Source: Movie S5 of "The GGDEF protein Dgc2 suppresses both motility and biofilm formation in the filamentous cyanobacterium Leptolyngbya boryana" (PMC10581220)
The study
The authors compare a laboratory wild-type strain with strains altered in dgc2, a gene encoding a protein with a GGDEF domain (the motif of enzymes that make the signalling molecule c-di-GMP), and examine filament movement, colony patterns and biofilms.

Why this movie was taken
It is part of the description of collective behaviour on solid medium. The text places it with the strain in which dgc2 is deleted (Δdgc2); the movie caption does not name the strain. Dense groups of filaments are classed as comet-like (wandering) or disk-like (rotating) clusters. Three separate fields are shown side by side: A, comet-like clusters; B, a comet-like and a disk-like cluster; C, a field with a disk-like cluster. No fluorescent marker is described; the images are greyscale, from low-magnification microscopy (1.25× objective), and dense clusters look dark. The printed clock runs from 00 to 60 min, apparently one frame per minute. Scale bars 0.5 mm.

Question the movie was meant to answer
Do the clusters keep their type, shape and movement over time, and what happens when clusters meet?

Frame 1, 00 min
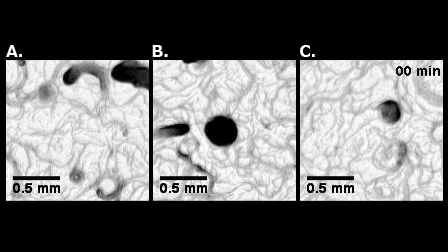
Leptolyngbya boryana grows as filaments, chains of photosynthetic cells that move as a unit. On agar such filaments can glide along their long axis; in other filamentous cyanobacteria this relies on type IV pili and secreted polysaccharide slime, and probably does here. Gliding filaments that touch tend to align, and slime may hold them together and guide followers, so crowds can form without a leader. Dgc2 carries a GGDEF domain, suggesting it makes c-di-GMP, which in many bacteria favours staying put over moving. The text places this movie with Δdgc2, where that restraint may be weakened, and asks whether the resulting crowds persist and what happens when they meet.

At the start, filaments are already sorted into a sparse network of bundles or trails and much denser clusters, dark because packed, pigmented filaments block light. In A, two comets have dense rounded fronts; one trails a thinning, curved tail, probably marking its recent path. Fainter small clusters and a ring lie nearby, perhaps at earlier stages. In B, a comet points toward a compact disk about 0.35 mm wide, so a collision is possible. In C, a smaller, unevenly packed disk sits near a loose crescent. One frame cannot show wandering or rotation.

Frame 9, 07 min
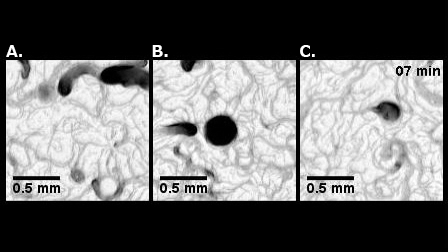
The comets are advancing head first while the dense disk turns in place, so the two types already differ in how they move. In A, both fronts cover 0.10 to 0.13 mm in 7 min, about 15 to 19 µm/min, and their tails follow; the smaller comet curves as it goes, and the larger one closes on its tail until the two nearly touch. Most filaments in a comet probably glide the same way, so their pushes add up to net travel. In B, the comet halves its gap to the disk, to about 0.08 mm, without contact. The disk keeps its size and place while slight irregularities along its rim shift counterclockwise at about 5° per min, a rim speed near 14 µm/min. Its filaments probably glide about as fast as a comet's, but in circles, so their motions cancel.

Weaker clusters are less stable. C's loose disk also turns counterclockwise: its densest arc swings from the far flank over the top, while a point joined to a trail grows on the side it is turning toward. The crescent below it thins into an arc with a small dense head, and the dark bundle in B breaks into pieces.

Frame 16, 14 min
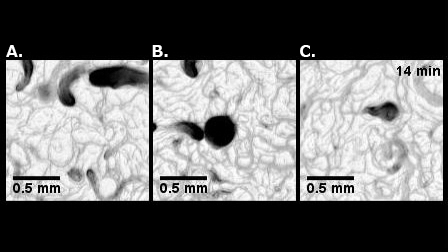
The comet in B reaches the turning disk, and the two touch without yet merging. As it nears the disk its head bends aside, in the direction in which the near rim is moving, and meets the rim at about 12–14 min. The disk stays compact and keeps turning counterclockwise at 4 to 5° per min. Filaments circling at that rim could sweep arrivals along with them or draw them in, although the head began to bend before contact, perhaps along existing trails, and filament exchange cannot be seen through such dense packing.

In A, both large comets keep about 15 to 17 µm/min, yet the smaller one now hooks back on itself. A comet can evidently turn without losing its form, probably because trailing filaments align with those ahead. The larger one has not merged with the tail it approached. Below, filaments bordering the pale ring draw out into a small comet heading away from it.

C's loose disk is becoming pear-shaped: its point darkens and extends about 0.08 mm outward, and the dense arc keeps turning toward it. Filaments are probably streaming out of the circling group through that point, so it may be a leading end rather than a tail.

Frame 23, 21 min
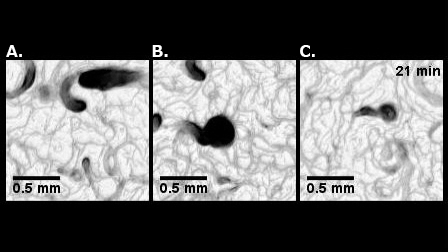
The comet in B is now joining the disk and being carried round with it. The gap between them closes at about 16 min, and by 21 min the head and disk share one dark outline, with the tail shortening behind. The leading edge of the joint bulge moves roughly 20° counterclockwise along the rim between 16 and 21 min, about the disk's own turning rate. Filaments circling at the rim probably align the arrivals and sweep them along. The disk stays in place. A second dense body comes in along the first comet's path but begins to turn along the field's edge.

C's cluster is coming apart: a dense, comet-like part advances and a narrowing neck links it to a smaller round remnant with a paler centre. The remnant still turns counterclockwise, at roughly 4° per min, so filaments probably leave the circling group along a shared exit on its rim; a loosely packed disk may not keep its type. The crescent's dense head, having slid clockwise round its arc, disperses.

In A, the larger comet holds about 16 µm/min and reaches the smaller comet's curved tail, while that comet completes a near U-turn intact. A third comet near the corner curves the opposite way, clockwise around a paler area.

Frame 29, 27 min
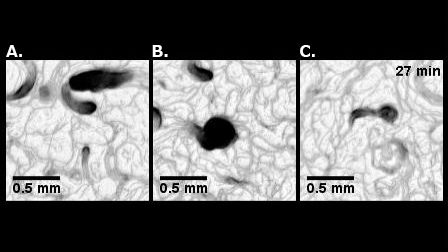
The disk in B is absorbing the comet while it turns. The tail outside the rim keeps shortening, to a faint wedge by 27 min, while the shared mass stays compact. The joint bulge moves on by about another 20° counterclockwise, so the newcomers now travel with the rim, and the tail is probably being reeled in at the place where it meets the disk. The dense body at the field's edge does not follow the first comet in: it turns and slides along the edge, and the comet above also turns aside.

In A, the larger comet's front (about 16 µm/min) presses against the smaller one's tail, yet the smaller head, its U-turn done, glides the opposite way at a similar speed. Contact with a tail has so far stopped neither head, probably because each keeps its own filament alignment. The small comet below advances faster, at roughly 20 µm/min.

C's cluster remains a dumbbell: its leading end bends, while the round remnant stays put and still turns, at about 3° per min, joined by a neck. The former crescent now outlines a faint ring.

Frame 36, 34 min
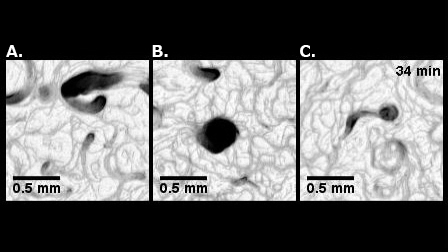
In A, the two large comets now touch along a curled outline. The larger comet's front slows slightly, to about 14 µm/min, and bends as it meets the smaller one's tail, until their outlines join. The smaller head keeps turning the same way, toward the larger comet's flank. The larger comet may be aligning with the tail or simply pushing across it. A head-to-tail loop like this could seed a rotating cluster, as proposed for another filamentous cyanobacterium, Pseudanabaena [PMC8365994], but it has not closed. The small comet below keeps a little over 20 µm/min, and another condenses nearby.

In B, the disk finishes taking in the comet: the tail disappears, leaving a paler fringe behind the joint bulge, and the bulge's leading edge has been carried to the disk's base, about 70° round from where it stood at 16 min. The disk therefore keeps its type, place and counterclockwise turning, about 4° per min, through the merger.

In C, the leading end advances and elongates while the neck thins and the remnant rounds up in place, turning more slowly, as if wandering and circling filaments were separating.

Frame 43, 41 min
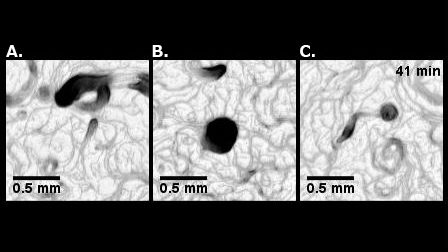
In A, the smaller comet's head swings up into the larger comet's side. It holds about 16 µm/min and meets the larger comet's rear flank at about 39 min; by 41 min their outlines overlap. The larger front pushes past the smaller one's tail, which now draws away from it, so it is crossing that track rather than following it. The two touch side-on, and whether the smaller comet's filaments will align and join is still open. A third comet advances along the parallel filaments behind the larger one, as trail guidance would predict. In the corner, a small cluster starts down the same clockwise arc that an earlier comet has just left, which fits guidance by trails too.

In B, the disk stays in place and keeps turning counterclockwise at about 4° per min. Its leftover fringe shrinks as it follows the bulge round the rim, so the newcomers are still carried as one patch rather than spread evenly. The comet above turns farther away.

In C, the leading end advances while its neck fades and the round remnant stays put; its turning has slowed until it can hardly be resolved. The faint ring below becomes a clearer spiral, probably as circling filaments wind inward.

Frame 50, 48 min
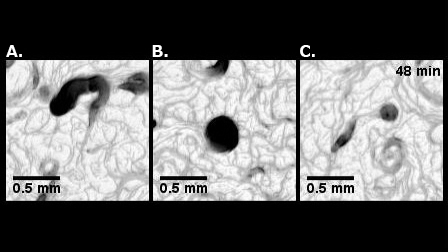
In A, the smaller comet joins the larger one, lengthening it instead of closing the loop. Its head pushes into the larger comet's rear and settles there by about 45 min, while its tail draws away from the larger front, so the gap opens and a hook remains. The larger front keeps about 15 µm/min, and a seam still separates the two, so their filaments have probably aligned without mixing. The small comet below runs into the same tail at about 45 min and overlaps it by 48 min. The third comet follows from behind, as expected if tracks and aligned filaments recruit.

In B, the disk keeps turning in place. The fringe moves on from lower flank to base, and the bulge's leading edge, about 135° round from where it stood at 16 min, now nears the flank opposite the point of entry. The comet above leaves, still curving.

In C, the leading part becomes a short, separate comet as its dense portion advances and the neck all but disappears. The round remnant stays put with no clear turning left to follow, either because circling has slowed or because its filaments are now too evenly spread to show it. The spiral persists with a small dense spot at its centre.

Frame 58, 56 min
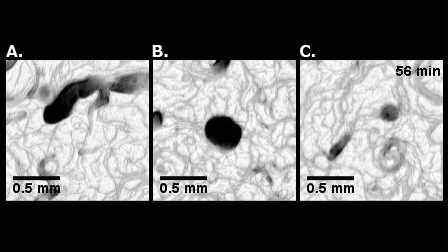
In A, the joined comets now travel as one longer body, and the hook at the rear is being drawn in. The front keeps about 13 to 14 µm/min. The smaller comet's former head is carried along as a rounded lobe, so its filaments are now moving with the larger comet's; the seam beside it persists but softens, perhaps as mixing begins. The small comet that hit the tail pushes to its outer side, kinking the tail as it shortens, so the two are not yet simply aligned. The comet behind closes to contact with this rear, at about 13 µm/min.

In B, the disk stays in place but is less round. The shoulder on its flank, roughly 0.03 mm proud of the rim, is the leading edge of the comet's joint bulge, now carried half a turn from where it stood at 16 min; the paler fringe follows. The disk has therefore rotated with the newcomers still unevenly packed at its edge. Another dense body enters by the earlier route and turns along the field's edge as its predecessor did.

In C, the comet has separated and advances at 11 to 14 µm/min, while the round remnant holds its place. The spiral persists, but its central spot is no longer distinct.

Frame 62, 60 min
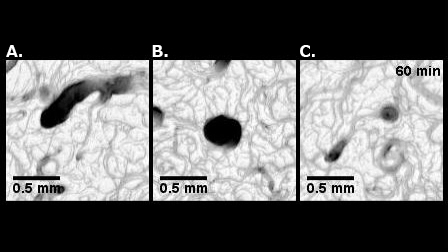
In A, three clusters are becoming one continuous travelling body. The joined comets keep about 14 µm/min, while the lobe flattens and its seam fades, so the smaller comet's filaments are now probably aligning or mixing with the larger comet's. The small comet pushing out of the tail swings into the third comet's leading edge; their outlines overlap by 60 min, but shared alignment is not yet established.

In B, the disk stays in place and still turns counterclockwise, at 4 to 5° per min; the shoulder left by the absorbed comet has now been carried a little more than half a turn.

In C, the comet keeps about 10 to 12 µm/min and becomes more compact; the remnant stays put, and a dense patch reappears on the spiral's inner arm.

Over the hour, dense clusters largely kept their type even through mergers, whereas C's loose disk, which was turning at the start, split into a comet and a stationary remnant. Local alignment and cohesion probably explain both outcomes, but these fields alone cannot show what Dgc2 contributes.

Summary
*Leptolyngbya boryana* filaments glide along their length. Probably held by slime and aligned by contact, they form crowds that either travel (comets) or turn in place (disks).

In A, comets advanced head first at about 13–19 µm/min, a small one at about 20. One made a U-turn by 27 min, met the larger comet's flank at about 39 min and joined it by 45–48 min. By 60 min they moved as one long body, with two further comets overlapping its rear.

In B, the disk turned counterclockwise throughout, at about 4–5° per min. A comet touched it at 12–14 min, joined it by 16–21 min and was absorbed by 34 min. The joint bulge was carried about 200° round the rim between 16 and 60 min, while the disk stayed in place.

In C, a loose disk, also turning counterclockwise, drew out a leading end from about 4–7 min, became a dumbbell by 27–34 min, and by 48–56 min had split into a comet and a stationary round remnant whose turning could hardly be resolved after 40 min.

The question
The movie answers this largely. Dense clusters kept their type and style of movement for an hour, but their shape was less fixed: comets curved and lengthened, and the disk became less round (0, 34, 60 min). When clusters met, they usually joined: comet with comet (48, 60 min) and comet into disk (21, 34 min), with the disk remaining a disk and still turning. Contact alone did not guarantee immediate merging: A's larger comet pushed past the smaller one's tail (34–41 min). C's loose disk is the exception, since part of it became a comet (14–60 min). Filament mixing is unseen and encounters are few. The three fields come from different hours of a single Δdgc2 field (Movie S3B), so they are not independent. There is no wild-type field here. In the companion Movie S1, wild-type and complemented filaments stay put for 20 min while Δdgc2 and dgc2− filaments glide, and Movie S3 shows similar dense clusters in dgc2−. Losing Dgc2 function therefore seems to release gliding, on which these crowds depend; whether Dgc2 also affects how they merge is untested.

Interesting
1. The disk's rim moved at about 13–14 µm/min, the same as many comets, so disks and comets may be the same gliding filaments arranged in circles or in parallel. My confidence is moderate. In *Pseudanabaena*, rotating clusters were faster than wandering ones, at a median of 0.49 against 0.28 µm/s [PMC8365994]. Single Δdgc2 filaments in Movie S1 glide at roughly 20–31 µm/min, so crowding may slow them, though conditions may differ. Speed against cluster size and distance from a disk's centre, with sparsely labelled filaments on the same agar, would test this.

2. C's loose disk split while B's dense disk absorbed a comet, so packing may set whether circling is stable. My confidence is moderate for the contrast and low for the cause. Movie S6 likewise shows disks that survive repeated hits and others that release comets and collapse. Seeding disks at different densities, and following who leaves, would test it.

3. Turning shows no clear handedness. A's U-turning comet, B's upper comet, C's comet and both disks went counterclockwise as displayed; A's corner and lower comets, B's incoming comet and C's crescent head went the other way, and Movie S6 includes disks of both directions. Single *Lyngbya* filaments do bend consistently to the right on a dry surface [PMC12956854], so a weak bias remains possible. My confidence is low. Scoring turns in many fields of known orientation would test it.

